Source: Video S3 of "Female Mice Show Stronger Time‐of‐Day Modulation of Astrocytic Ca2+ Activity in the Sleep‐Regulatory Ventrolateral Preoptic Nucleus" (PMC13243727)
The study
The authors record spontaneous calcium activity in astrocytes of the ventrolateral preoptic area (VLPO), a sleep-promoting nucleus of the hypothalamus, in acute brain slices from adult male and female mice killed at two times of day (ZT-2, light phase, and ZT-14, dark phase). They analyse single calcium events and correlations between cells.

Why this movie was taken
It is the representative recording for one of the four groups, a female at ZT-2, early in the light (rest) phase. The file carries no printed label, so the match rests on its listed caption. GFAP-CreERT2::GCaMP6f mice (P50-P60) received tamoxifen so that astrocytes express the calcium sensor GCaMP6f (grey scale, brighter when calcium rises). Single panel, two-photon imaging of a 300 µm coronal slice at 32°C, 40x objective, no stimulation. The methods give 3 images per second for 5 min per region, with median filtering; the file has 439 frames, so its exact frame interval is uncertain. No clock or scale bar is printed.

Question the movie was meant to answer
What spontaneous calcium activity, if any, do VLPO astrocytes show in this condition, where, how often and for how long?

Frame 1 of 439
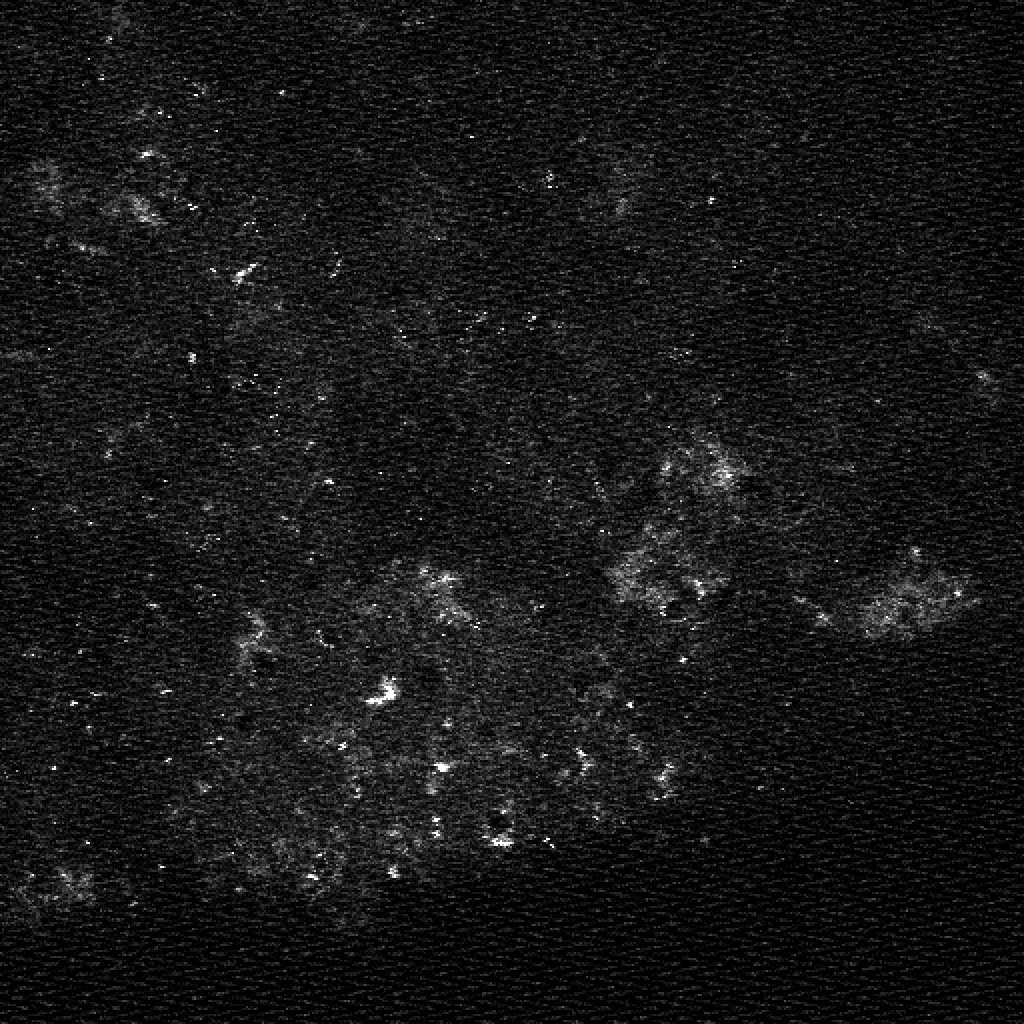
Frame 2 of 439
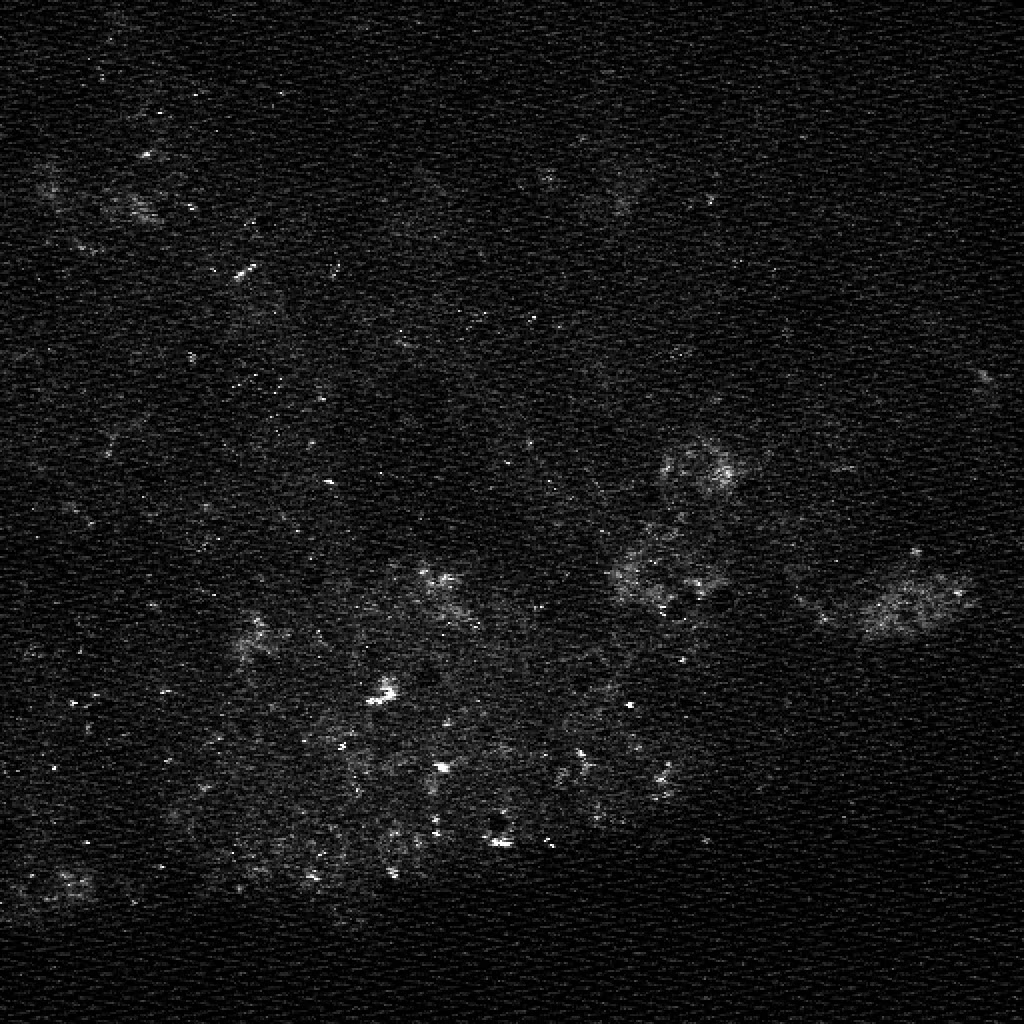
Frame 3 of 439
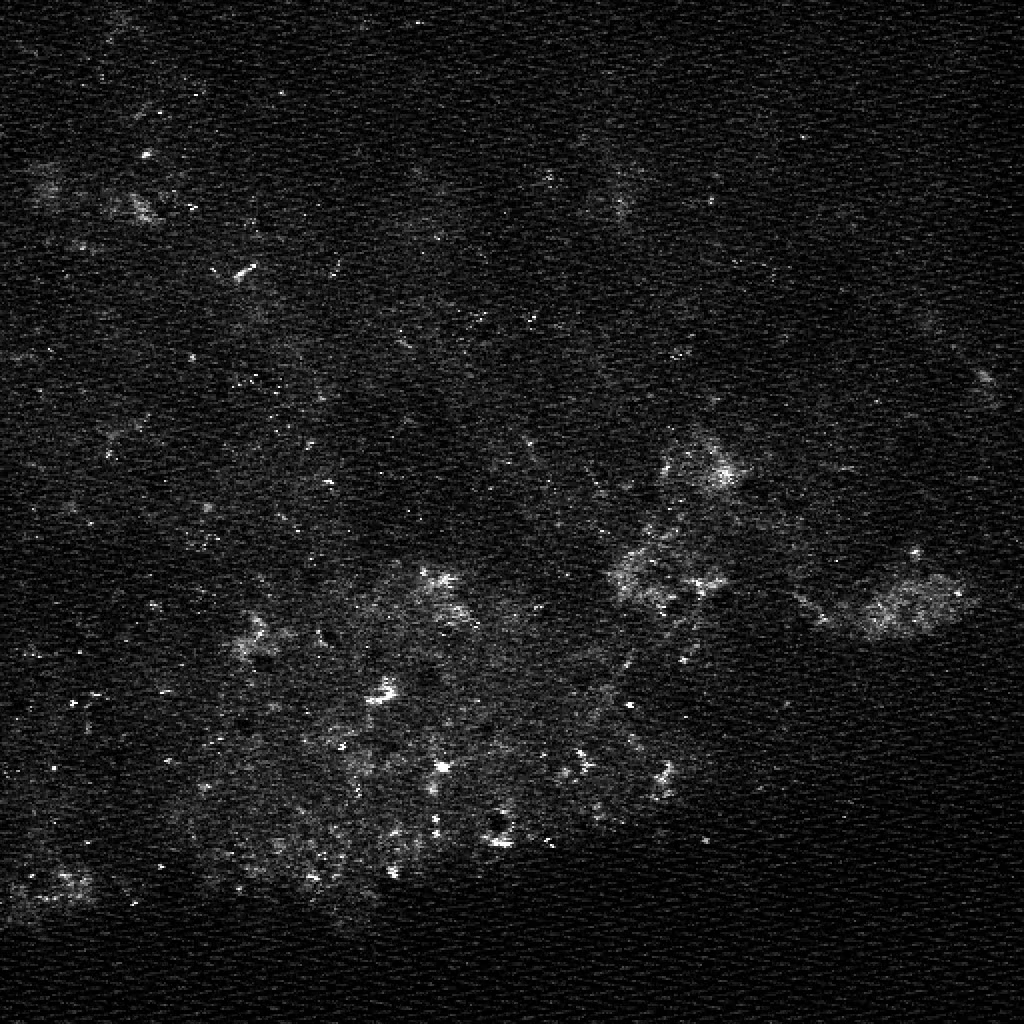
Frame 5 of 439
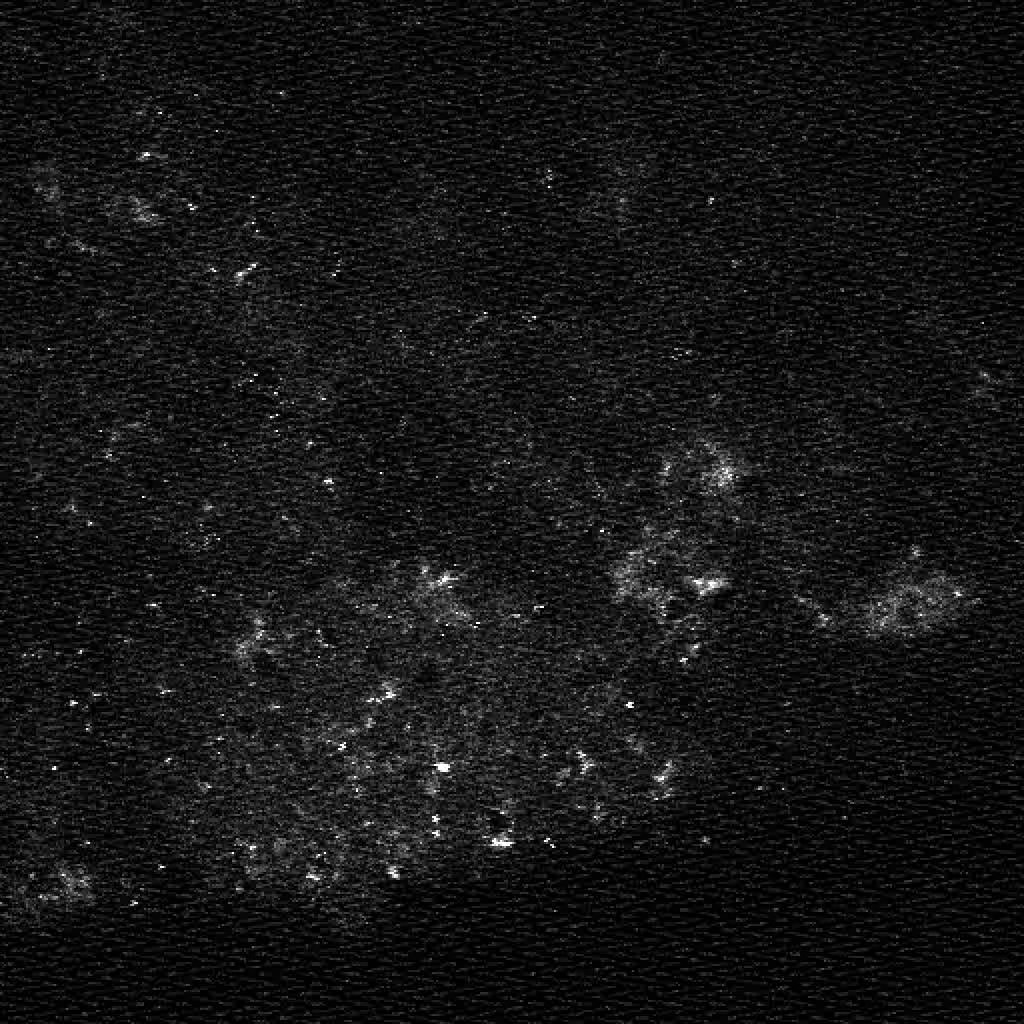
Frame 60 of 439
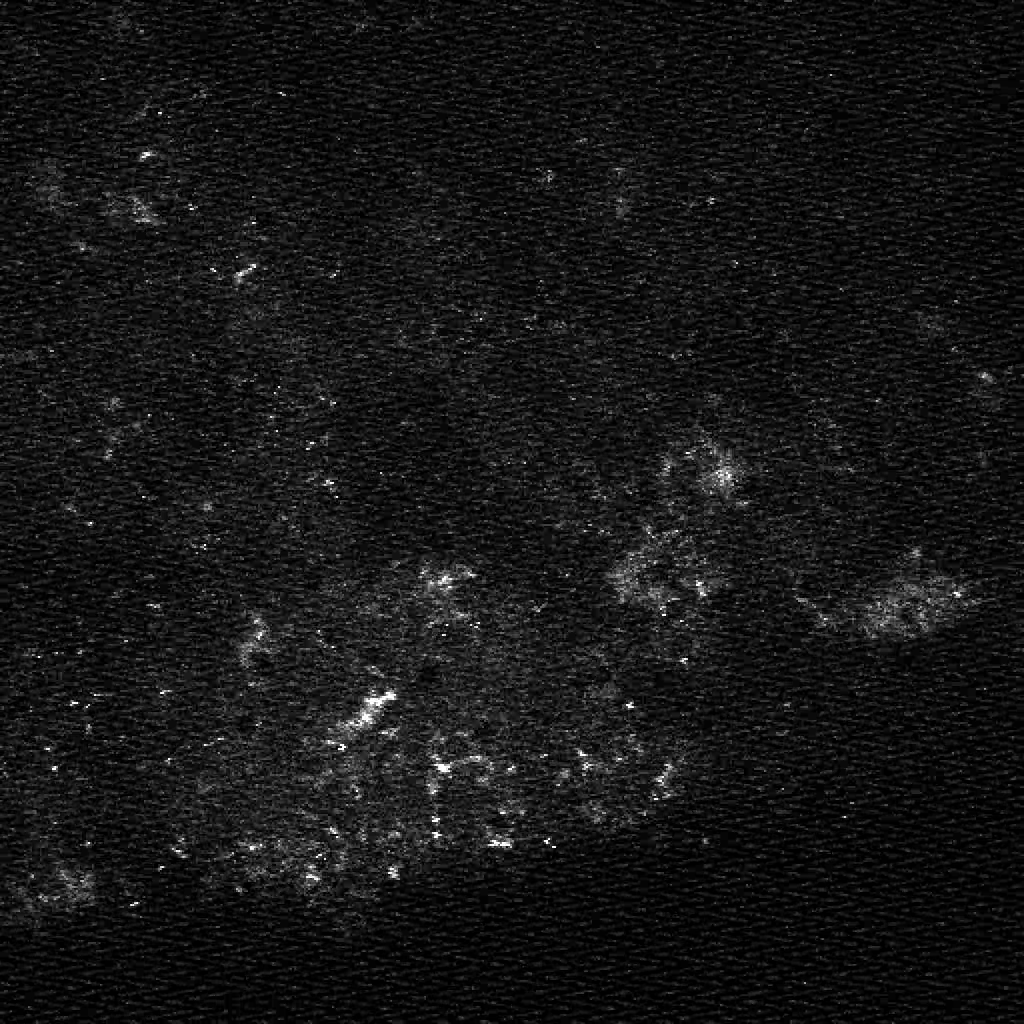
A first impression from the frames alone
Spontaneous calcium activity builds up during an unstimulated recording. Seen: in frames 1-76 a few sites are active at once (middle process, ring-shaped territory's spot and patch). From about frame 313, and clearly in frames 376-439, many separate sites light in the same territory, while the oval territory looks almost unchanged. My summary's threshold count gave roughly doubled event onsets and tripled active area from the first to the last quarter. Inference: the system is not stationary, so a rate averaged over the recording depends on when it starts. Possible causes are accumulating ATP, adenosine or other neuromodulators, rising neuronal activity, slice recovery, laser-evoked calcium, or a small focal shift into a more active plane. Known: intense two-photon excitation can itself evoke astrocyte calcium signals.

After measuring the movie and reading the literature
Astrocyte calcium activity grows during one unstimulated recording
In one of four brain-slice recordings, the share of an astrocyte-rich patch showing calcium activity clearly grew, by about 70 percent from the first to the last quarter, for a cause that was not tested; in the other three the change was weaker, inconsistent or absent.

Two tests that would settle this finding cannot be run on the file: an independent check of focus, and a change of laser dose. What can be measured is clear in one of four movies.

Astrocytes in the ventral territory become more active as the recording proceeds, but less dramatically than the first reader thought. With each small block of tissue expressed relative to its own local baseline and noise made equal throughout, the active fraction climbs gradually from 144 to 278 (x1e-4) between the first and last eighth, about 1.7-fold between quarters at all four thresholds. The rise appears in 32 of 39 tiles. Separate event starts rise only about 1.3-fold; they do not double. Events are not larger late on. More sites take part: 581 blocks are active at some time in the first quarter, 890 in the last.

This is not simply a brightening picture. The image does brighten, by about 12% in event-free tissue and 24% in active blocks, while the area outside the slice stays constant. Imposing such ramps on a stationary version of the data produces no growth. A raw-intensity threshold exaggerates the trend, which may explain the 'tripled' area (inference).

The neighbouring ring-shaped territory is active but flat; the tissue above rises from a low level. The oval never shows a detectable event, so its constancy says little.

Focus is the main rival. Cell-body shadows keep their positions and average contrast, but the resting pattern changes most where activity rises. New calcium activity would do this; so would a micron-scale shift.

The other movies are not clean negatives. Female ZT-14 rises 1.4 to 1.5-fold, significant only at the lower threshold, amid brightness jumps. Male ZT-2, cut before its light leak, ends 1.35 to 1.44-fold higher after a mid-recording peak, without a significant slope. Male ZT-14 has few events and no growth.

The source paper pools events over each recording and removes slow fluorescence changes; no text, figure or supplement plots activity against time within a recording. Its agreement between first and last recordings of the day concerns different recordings. The nearest paper I opened is a review listing photostimulation as a limitation. A recalled report of infrared-induced astrocyte hyperactivity was not found and stays a lead.

Verdict: real growth of calcium activity in the imaged plane is most likely (about 60%), focal creep next (30%). That the same cells change, and why, is untested. It is a caution about averaging non-stationary activity, from one clear recording.

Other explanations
1. Axial creep into a more active plane, about 30%. For: resting pattern decorrelates in the territory (0.90) and mid-field (0.876), where activity rises, more than in the oval (0.985) or ring (0.955); brightness ramps everywhere, even event-free. Against: shadows keep place and average contrast, though individual shadows vary, e.g. one at (768,643) changes area 98 to 148; ring activity flat. New calcium activity would also decorrelate the pattern. A micron-scale shift is not excluded.
2. Gain, display or noise artefact alone, about 5%. Against: constant dark floor, unequal regional rise, ramp controls negative. It partly explains the first reader's larger numbers.
3. Chance local artefact or other, about 5%.

Causes within the 'real' account (all untested): slow waxing of one territory, about 35% (for: S1 and S4 wax and wane; against: steady climb over the record); laser-evoked activity, about 35% (for: brightness also climbs in S2 and early S1, a check, and activity tends upward in S1 and S4; against: ring flat, S2 does not grow, no power data); neuromodulator build-up or slice recovery, remainder (slices had at least 1 h recovery plus 10 min equilibration).

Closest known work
Nearest opened: PMC8216559 (opened in part), a review naming 'possible photostimulation or photodamage' as a limitation of astrocyte microdomain imaging. Same concern; it reports no run-up in the passage read. What is left as new is only the measured within-recording growth in one VLPO movie.
PMC13243727 (opened; source): same movie; recording-averaged measures, no within-recording time course.
PMC5501536 (opened in part): astrocyte hyperactivity in hippocampal slices with more active cells and events, but evoked by amyloid oligomers through TRPA1.
PMC7721441 (opened in part): ROS-gated astrocyte transients in Drosophila; a possible mechanism only.
PMC8533159, PMC5524333 (opened; the laser terms searched gave no match).
From memory only: a report titled roughly 'Infrared excitation induces heating and calcium microdomain hyperactivity in cortical astrocytes'. The search by that title did not return it, so it is an unread lead. 'Known kind' in my verdict leans on this lead and on the review's caution.

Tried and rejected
- Raw-intensity fixed threshold: inflates the increase; inverted counts also rise (6 to 41 onsets); replaced by noise-equalised dF/F.
- Gain or additive ramp as full explanation: mirrored-data controls negative. These test scaling, not focus.
- Frame-wide flicker: removing common mode leaves the result.
- Detrended surrogates as too lenient: undetrended surrogates give the same answer in the territory.
- My first reading that the other movies simply lack the trend: narrowed, because S1 and S4 tend upward.
- Lateral drift, duplicate frames: rejected.
- S1 late jump (281 onsets in the last eighth): stray light, frames about 513-557, plus corrupted frame 558.
- Tile-wise link of baseline and activity: not found (Spearman 0.15, p=0.20).
- Ten literature searches: no within-recording run-up found.

